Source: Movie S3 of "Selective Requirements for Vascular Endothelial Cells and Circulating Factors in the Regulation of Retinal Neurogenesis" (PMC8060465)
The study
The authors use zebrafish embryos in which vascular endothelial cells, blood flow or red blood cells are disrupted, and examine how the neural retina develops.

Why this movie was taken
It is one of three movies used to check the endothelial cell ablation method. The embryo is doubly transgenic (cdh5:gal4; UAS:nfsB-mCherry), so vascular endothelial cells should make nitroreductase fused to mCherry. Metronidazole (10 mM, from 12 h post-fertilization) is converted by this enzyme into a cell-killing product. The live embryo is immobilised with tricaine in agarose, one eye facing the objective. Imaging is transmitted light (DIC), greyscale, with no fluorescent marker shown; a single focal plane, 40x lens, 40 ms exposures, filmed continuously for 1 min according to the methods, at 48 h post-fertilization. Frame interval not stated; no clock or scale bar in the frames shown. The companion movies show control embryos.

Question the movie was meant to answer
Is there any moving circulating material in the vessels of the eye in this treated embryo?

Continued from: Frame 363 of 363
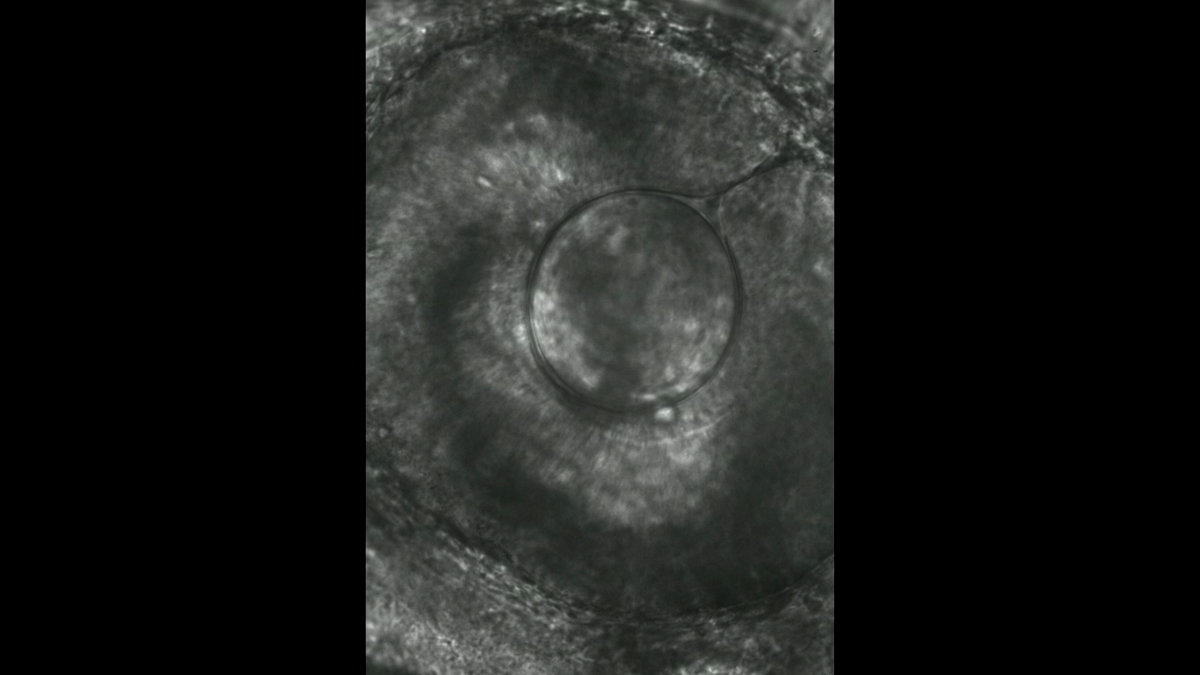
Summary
In a 48 h zebrafish, the heart normally drives red cells through the choroid fissure into hyaloid vessels behind the lens; a hyaloid vein around the lens returns them through the fissure to the vessels of the eye surface [PMC4406013]. Those channels depend on an endothelial lining. Here cdh5-driven nitroreductase should convert metronidazole into a toxin inside endothelial cells and remove that lining. The eye showed no visible circulation at any of about 122 distinct exposures, roughly two per second if they span the minute (most exposures are repeated to make the 363 frames). No cell appeared in the fissure, the gap where it meets the lens, the lens margin, the view through the lens or the tissue just outside the eye. Lens and retina showed no pulse, only a slow settling of a fraction of a micrometre. Retina and lens kept their organisation, probably helped by oxygen diffusing through the skin; other young embryos survive for days without circulation [PMC7554775].

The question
No moving circulating material is visible in this eye. The movie answers this clearly for the imaged plane, less securely for the whole eye. In both companion embryos, one with the transgenes but no drug and one with drug but no nitroreductase, dozens of cell-sized signals move at every exposure, in the fissure, around the lens and over the eye. The same analysis finds none here. In the drug-treated control, out-of-focus cells are visible even through the lens, so deep flow is less likely to have been missed. A rare fast cell between exposures, sparse deep flow and cell-free plasma flow remain possible. Because metronidazole without nitroreductase leaves flow intact, the drug and the mounting are not enough to stop it. The result fits successful endothelial ablation but does not prove it, because heart failure or missing red cells, perhaps themselves caused by the ablation, would look similar.

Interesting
The retina hugs the lens, apart from a small gap at the fissure, whereas both controls have a crescent-shaped space between lens and retina. Without hyaloid vessels and flow, that space may not open or may collapse. Confidence is low, because eye tilt and focal plane differ between embryos. Three-dimensional imaging of the gap in several embryos per group would test it.

The choroid fissure margins remain distinct. Hyaloid vessels supply enzymes that help remove the basement membrane between these margins [PMC7311462], and embryos lacking early hyaloid vessels show delayed removal, though no coloboma was reported [PMC7215994], so endothelial loss might delay fusion. Confidence is low: most laminin is normally gone by 48 h, but the drug-treated control also shows a seam, with blood running along it. Laminin staining of treated and control embryos from 36 to 72 h would test it.

A bright body, about 5 µm across if the magnification matches the control that has a scale bar, stays fixed at the lens edge throughout. It could be a dying endothelial cell or its debris, a lodged blood cell, or a lens or retinal cell. It is very unlikely to be freely circulating, but its identity is uncertain. mCherry imaging with a cell-death stain and macrophage and red-cell reporters would distinguish these.

The retina has radial texture beside the lens but no sharply resolved layers. Differentiation could be delayed by losing blood flow or endothelial signals, but confidence is low because layers are only emerging at this age and this is one plane. Markers of proliferation, ganglion cells and photoreceptors, compared with flow-less embryos that keep endothelium, would test this.

